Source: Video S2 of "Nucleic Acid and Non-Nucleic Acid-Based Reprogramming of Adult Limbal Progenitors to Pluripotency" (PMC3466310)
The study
The authors take progenitor cells from the limbal epithelium (the ring around the cornea) of adult mice, grow them as neurospheres, and compare two ways of trying to reprogram them: medium conditioned by mouse embryonic stem cells (non-NAB), or a lentivirus, STEMCCA, carrying Oct4, Klf4, Sox2 and c-Myc (nucleic acid-based, NAB). They then test which cell types the treated cells can form.

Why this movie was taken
It belongs to the cardiomyocyte test of the NAB (lentivirus) cells; a companion movie covers the non-NAB cells. Embryoid bodies made in hanging drops were plated on gelatin-coated dishes in IMDM with 20% serum for 48 hours, then kept in 0.2% serum for 15 days. The movie is a single greyscale view that appears to be transmitted light, with no colour marker visible. The first frame is blank white. Frame interval, playback speed, exact culture day and scale are not given, and many frames are duplicates.

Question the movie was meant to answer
After the cardiomyocyte protocol, what activity, if any, does the culture show, where in the field, and with what pattern over time?

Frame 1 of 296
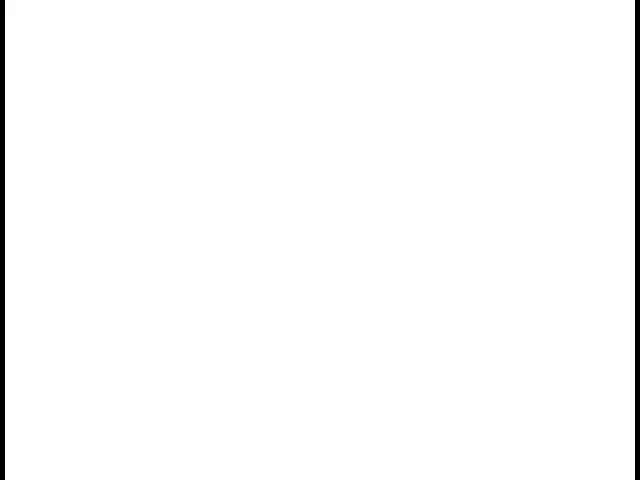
The culture under test descends from limbal epithelial progenitors, cells that in the adult mouse eye renew the corneal epithelium and would not normally make muscle. Here a lentivirus delivered Oct4, Klf4, Sox2 and c-Myc, factors that in other somatic cells can reopen silenced pluripotency genes and loosen the original identity. The treated cells were then aggregated into embryoid bodies, where cell contact and local signals can start germ-layer formation, including the mesoderm that gives rise to heart muscle. Plating on gelatin lets the aggregates attach and spread, and the drop to 0.2% serum probably curbs proliferation and favours differentiation.

If cardiomyocytes have formed, the functional test is contraction. In cardiomyocytes generally, pacemaker-like depolarisation opens calcium channels, calcium released from the sarcoplasmic reticulum drives the sarcomeres to shorten, and gap junctions spread excitation so that neighbours beat together. The movie can therefore ask whether any patch moves repeatedly, in one place and at a regular rhythm, as opposed to drifting or crawling. Motion alone would not prove cardiac identity, since skeletal or smooth muscle can also twitch.

The culture's present state is unknown: this opening frame is blank and shows no cells, so neither differentiation nor activity can be judged yet.

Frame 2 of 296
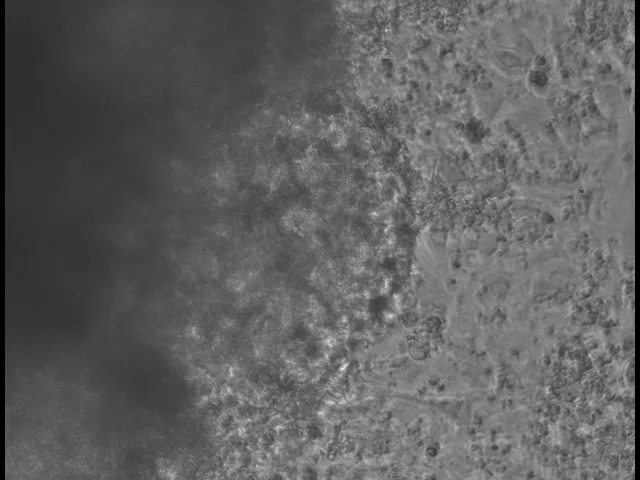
The embryoid body has attached and its cells have spread onto the gelatin, so the culture now has two neighbouring environments. The aggregate's core is many cells deep and blocks most of the transmitted light. Its mottled shoulder thins to a fairly sharp margin, and beyond it lies a thin sheet of flattened cells with faint outlines. Spreading like this generally depends on integrin adhesion and actin-driven crawling, with migration and some division feeding the outgrowth.

Small round, dark bodies sit singly and in clusters on the flat sheet. They are probably loosely attached, dying or shed cells, as might be expected after long culture in low serum, though shape alone cannot settle that.

In other embryoid body cultures, beating areas often arise in the thicker, multilayered regions, where muscle cells couple closely, so the shoulder is a reasonable candidate. This first view of the cells gives a resting reference only; contraction cannot be judged from it, and no cell type can be assigned.

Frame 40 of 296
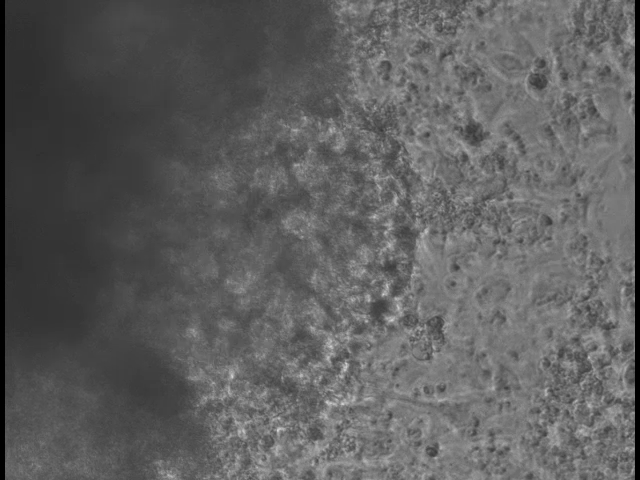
The embryoid body's shoulder contracts and recoils twice in this interval, and a third, weaker pull is under way in the current frame. The first pull comes almost at once, by frame 5, and has reversed by frame 8. The second begins at frame 17, is held with a changing shape until 22, and then lets go. At the peak of the first the tissue moves by up to about a fifth of the width of a loose rounded cell. The upper shoulder slides along the margin toward the lower part, while the outer margin is pushed outward over the sheet. The flat cells farther out do not move with it, which rules out a stage jump.

Crawling or division would not reverse like this. Coupled muscle-like cells probably shorten together, mainly along the margin, so that the tissue between them bulges outward, and elastic tissue springs back as they relax. The loose bodies touching the margin are carried outward with each strong pull, which suggests a mechanical link.

The current displacement has the same directions at roughly a third of the size, so it could be a weaker beat or one caught part-way. Three pulls in the same place favour muscle-like activity, but cardiac identity remains unproven.

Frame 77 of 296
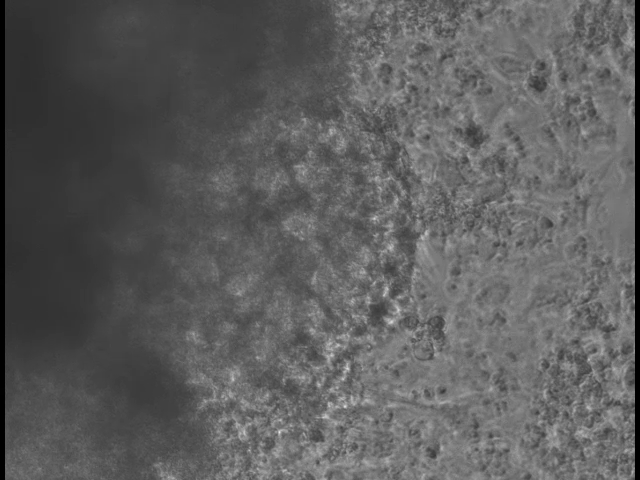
The embryoid body's shoulder relaxes from the weak pull of the last frame, rests, and then contracts once more. The tissue settles within a few frames and holds nearly steady until frame 65, when the whole multilayered region is displaced at once. By frame 68 the resting pattern is back and persists to the end. The upper shoulder again slides along the margin while the outer edge bulges toward the sheet, at about two thirds of the size of the first strong pull, and the flat cells beyond stay still.

A quiet phase, a brief pull and then recovery would fit coupled cells whose calcium rises, engages their contractile filaments and is then cleared, with elastic matrix restoring the shape. The repeated direction suggests that the same group of cells pulls each time. Whether a pacemaker-like group starts it is a guess. The loose bodies at the margin are nudged outward with the pull, probably because the tissue beneath or beside them moves.

Four separated pulls now show repetition. Each looks like a single snapshot, so their sizes and spacing do not give a beat rate, and cardiac identity is still open.

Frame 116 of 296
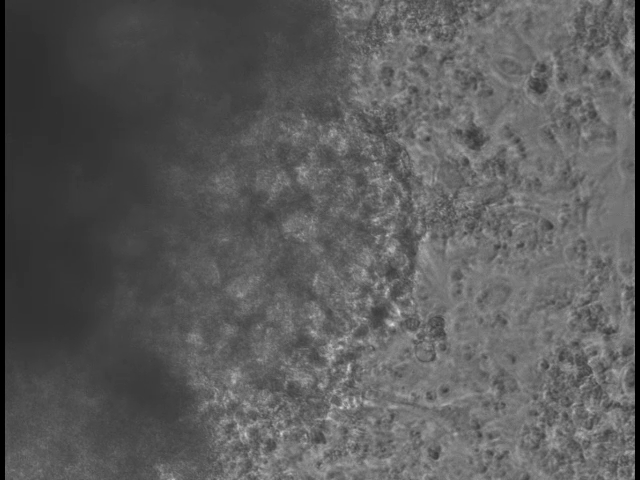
The embryoid body's shoulder contracts once near the start of this stretch and then rests. At frame 80 the multilayered tissue is displaced in the now familiar way, with the upper shoulder sliding along the margin and the outer edge bulging toward the sheet. By frame 83 it has recoiled. The pull is as large as the previous one and follows it closely, and no comparable movement is seen afterwards.

The near-identical size and direction suggest that the same coupled cells were recruited as fully as before. The long rest that follows could reflect weak triggering, but short beats that fell between recorded pictures would leave no trace, so a true pause is not shown.

A slower change runs beneath the beat. The shoulder creeps slightly toward the flat sheet, its dark rim looks more continuous, and the loose bodies beside it gradually rearrange. These changes do not reverse, so they are unlike a twitch. They could be crawling or slow actomyosin tension, though a gradual focus change may alter the look of the rim. Cardiac identity is no clearer.

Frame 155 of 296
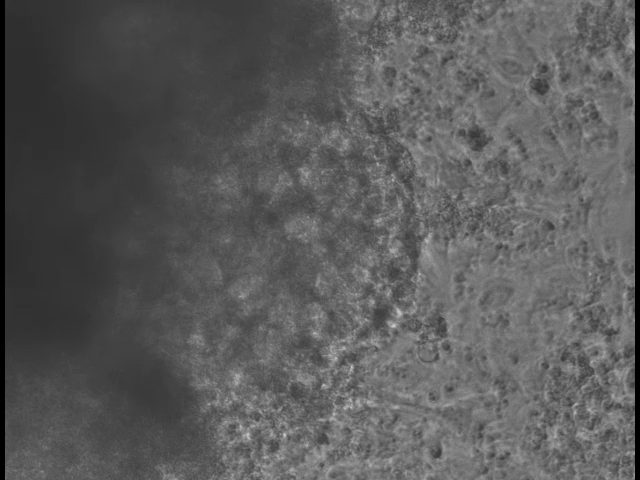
The embryoid body's shoulder makes two weak pulls in this stretch and is at rest in the current frame. The first appears at frames 122 to 124 and the second at 143 to 145, and each has reversed by the next new picture. Their directions match the strong pulls, with the upper shoulder sliding along the margin and the outer edge moving outward, but the tissue moves only about a third and a quarter as far. The flat cells do not share the movement.

The matching direction suggests that the same group of cells is shortening, probably as calcium rises and engages their contractile filaments. The smaller size could mean that fewer cells joined in or that less calcium was released. It could equally mean that a full beat was caught as it began or ended, and the movie cannot separate these.

A slow shift of the rim and of the loose bodies continues beneath the beats, and one dark body comes to sit clear of the cluster. Recurrence in one region favours muscle-like beating over crawling, but gives no pacemaker rhythm, and cardiac, smooth and skeletal muscle remain indistinguishable here.

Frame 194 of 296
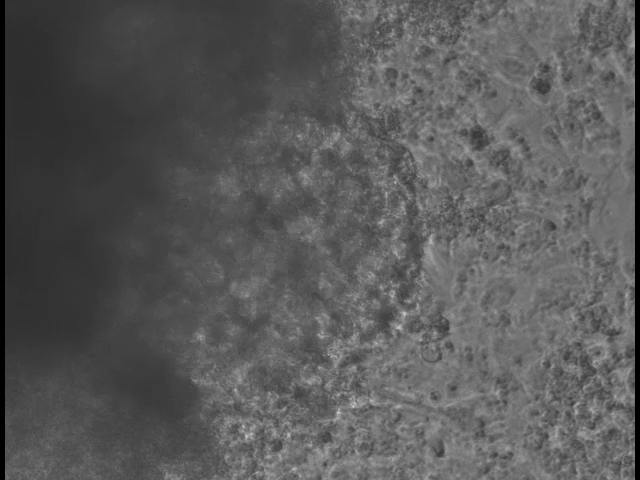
The embryoid body's shoulder contracts strongly once, relaxes, and starts a second strong pull in the current frame. The tissue rests until frame 170, when the whole multilayered region is displaced abruptly, and it stays displaced through frame 175 before recoiling. It then rests again until the current frame. In both pulls the upper shoulder slides along the margin toward the lower part while the outer edge bulges toward the sheet, so much the same coupled group probably acts each time. Bright patches blur and shift as the tissue moves.

A brief pull from a longer rest fits calcium-triggered shortening followed by calcium removal and elastic recoil. The longer displacement at 170 to 175 spans two successive pictures. It may be a sustained contraction, or two separate beats caught one after the other. The flat cells hold their places apart from a slow drift shared across the culture, so the movement belongs to the shoulder.

These pulls are nearly as large as those at the start, so the tissue has kept its ability to contract. The current pull has yet to reverse, and neither a regular rhythm nor cardiac identity is established.

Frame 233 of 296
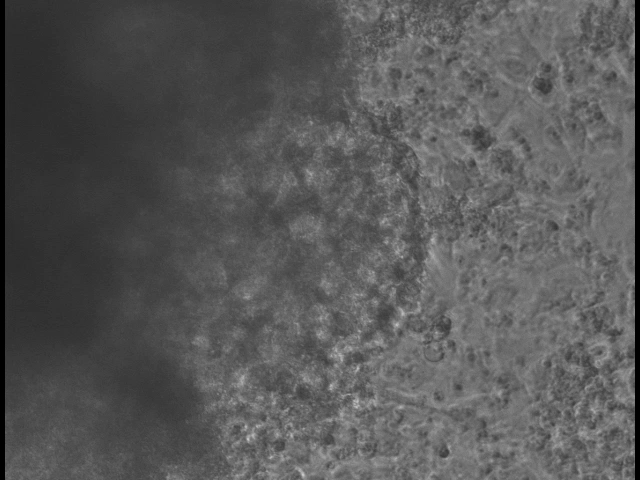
The embryoid body's shoulder relaxes from the pull under way at the last frame, and this reversal supports reading that excursion as a contraction. By frame 197 the upper shoulder has slid back along the margin and the outer edge has drawn back toward the core. The multilayered tissue then holds nearly the same texture to the end.

A quick return followed by a long hold would fit calcium being pumped back into stores, cross-bridges letting go and stretched matrix restoring the shape. During the pull the margin had moved out toward the sheet, so its recoil leaves nearby flat cells and loose bodies slightly farther from it. These cells need not have moved themselves. Afterwards the shoulder and sheet drift slowly in the same direction, which points mainly to the stage.

Compared with the two pulls in the previous interval, no new one is seen here, so captured activity looks intermittent and unevenly spaced. Brief beats could fall between recorded pictures, so the rate stays unknown, and movement alone still cannot separate cardiac from other muscle.

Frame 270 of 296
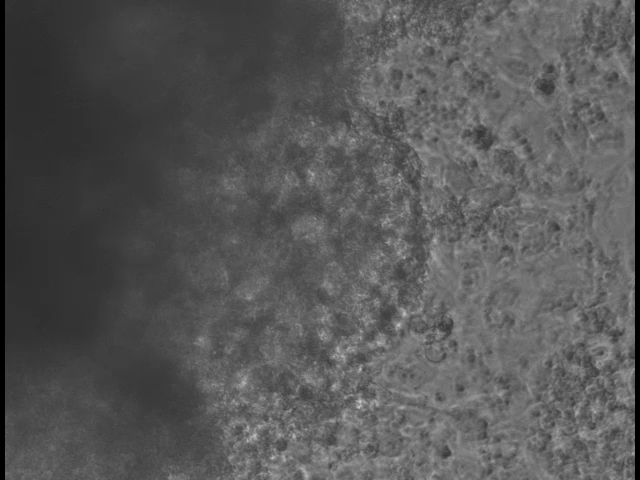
The embryoid body's shoulder makes one weak pull in the second half of this interval and otherwise rests. At frames 254 to 256 the upper shoulder slides along the margin and the outer edge shifts toward the sheet, then both return by frame 257. The directions match the earlier strong pulls, though the tissue moves less than half as far, and the flat cells stay put. The same muscle-like group is therefore probably still excitable after the longest captured rest so far.

The small size could reflect partial recruitment or weak calcium release, or a fuller beat recorded near its beginning or end. In coupled muscle generally, a rest like the one before it means the cells hold calcium low between excitations. Here it may be real, or beats may have fallen between the recorded pictures.

In the current frame the shoulder is relaxed, and the fan of fine streaks beside the margin keeps its form. Fine detail softens slightly across shoulder and sheet alike, which does not mark a pull. The activity still looks intermittent, without an established rhythm or cardiac identity.

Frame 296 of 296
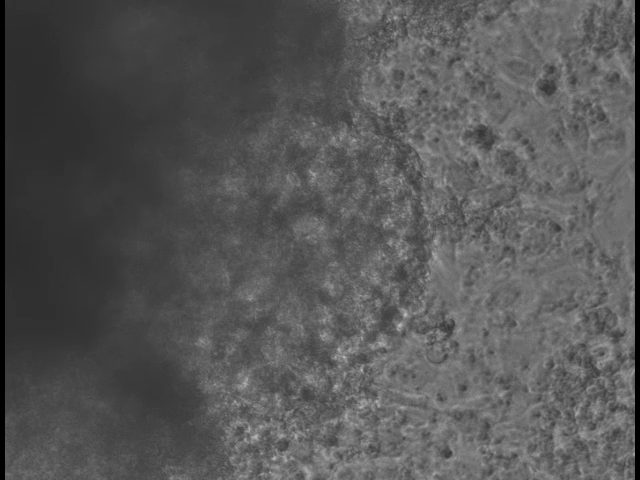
The embryoid body's shoulder rests through this final interval, with no pull detected. Its mottling, the fan of streaks beside the margin and the loose bodies keep their arrangement, apart from a small drift that shoulder and sheet share. Nothing here suggests that tension is being released between them. The cells may be less often excited by now, or their beats may have fallen between the recorded pictures.

Across the movie, the multilayered shoulder deforms and recoils ten times in the same pattern while the flat sheet beyond stays still. Six of these pulls are strong and four weak, and only one, a weak one, falls in the last third. This favours localised, repeated contraction by coupled muscle-like cells, probably driven by calcium cycling. The tissue shortens along the margin and bulges outward, so the active cells probably lie within the shoulder, mostly aligned with its edge, though that is a guess.

Uneven spacing could mean weak or immature triggering, or sparse sampling of a steadier beat. Without a known frame interval, no beat rate can be given. Cardiac identity would need tests such as troponin staining or electrical and calcium recordings.

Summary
The embryoid body grew from limbal progenitors carrying Oct4, Klf4, Sox2 and c-Myc. It forms a thick core and a multilayered shoulder, bordered by a sheet of flattened cells on gelatin. Its shoulder probably contains coupled, muscle-like cells. In such tissue generally, rising calcium engages contractile filaments, junctions spread excitation to neighbours, and calcium removal plus elastic recoil restore shape.

Frame 1 is blank and frame 2 shows the tissue at rest. The shoulder then deforms and recoils ten times. Strong pulls occur at frames 5–7, 17–22, 65–67, 80–82, 170–175 and 194–196. Weaker ones in the same directions occur at 38–40, 122–124, 143–145 and 254–256. No pull is seen from 257 to 296. Each time the upper shoulder slides along the margin and the outer edge bulges toward the sheet, by up to about a fifth of the width of a loose rounded cell. Beneath these events lies a slow drift shared by the whole field, and a slight creep of the shoulder toward the sheet.

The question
The movie answers the question mostly. The culture shows repeated, reversible contraction confined to the shoulder beside the dense core and to structures attached to its edge, while the flat sheet farther out stays still. The dense core is too dark to judge well. The pulls last one or two recorded pictures, each held for three frames, and are spaced unevenly by 4 to 20 pictures. Only one, weak, pull falls in the last third. The companion movie of non-NAB cells shows similarly brief, unevenly spaced excursions. The frame interval is unknown and beats may fall between pictures, so neither a beat rate nor irregularity of the underlying rhythm is established. Motion alone cannot establish cardiac identity.

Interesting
1. Pulls are unevenly spaced and differ in size. Weak triggering or partial recruitment could explain this, but so could sparse sampling. Loose cells visibly rearrange and flat cells change over only 98 distinct pictures, so the pictures may be far apart compared with a beat. Mouse iPS-derived cardiomyocytes elsewhere beat about 49 times a minute (PMC7169008). Confidence is high for recurrence, low for the cause of the spacing. Fast continuous recording with calcium imaging, then pacing and gap-junction block, would separate these explanations.

2. In strong pulls the shoulder shortens by roughly 1% along its margin and expands slightly across it. The active cells may be aligned with the edge, squeezing the tissue outward. Confidence is moderate for the pattern, low for cell alignment, because thick tissue also moves up and down. Three-dimensional imaging with sarcomere and troponin staining would test it.

3. A fan of fine streaks at the margin is present from the first view and is nudged by strong pulls, while cells farther out are not. It could be stress fibres or matrix folds that carry tension between aggregate and sheet. Confidence is moderate for the link, low for identity. Actin and matrix staining, traction-force microscopy and laser cutting would help.

4. A loose cluster beside the margin, with a translucent round body present from the start, slowly rearranges, and one dark body separates from it between about frames 105 and 135. The bodies may be dying or shed cells jostled by the beats, or cells moving on their own. Confidence is high for the rearrangement, low for its cause. Annexin V and a membrane-impermeant dye, with and without a contraction inhibitor, would separate these possibilities.

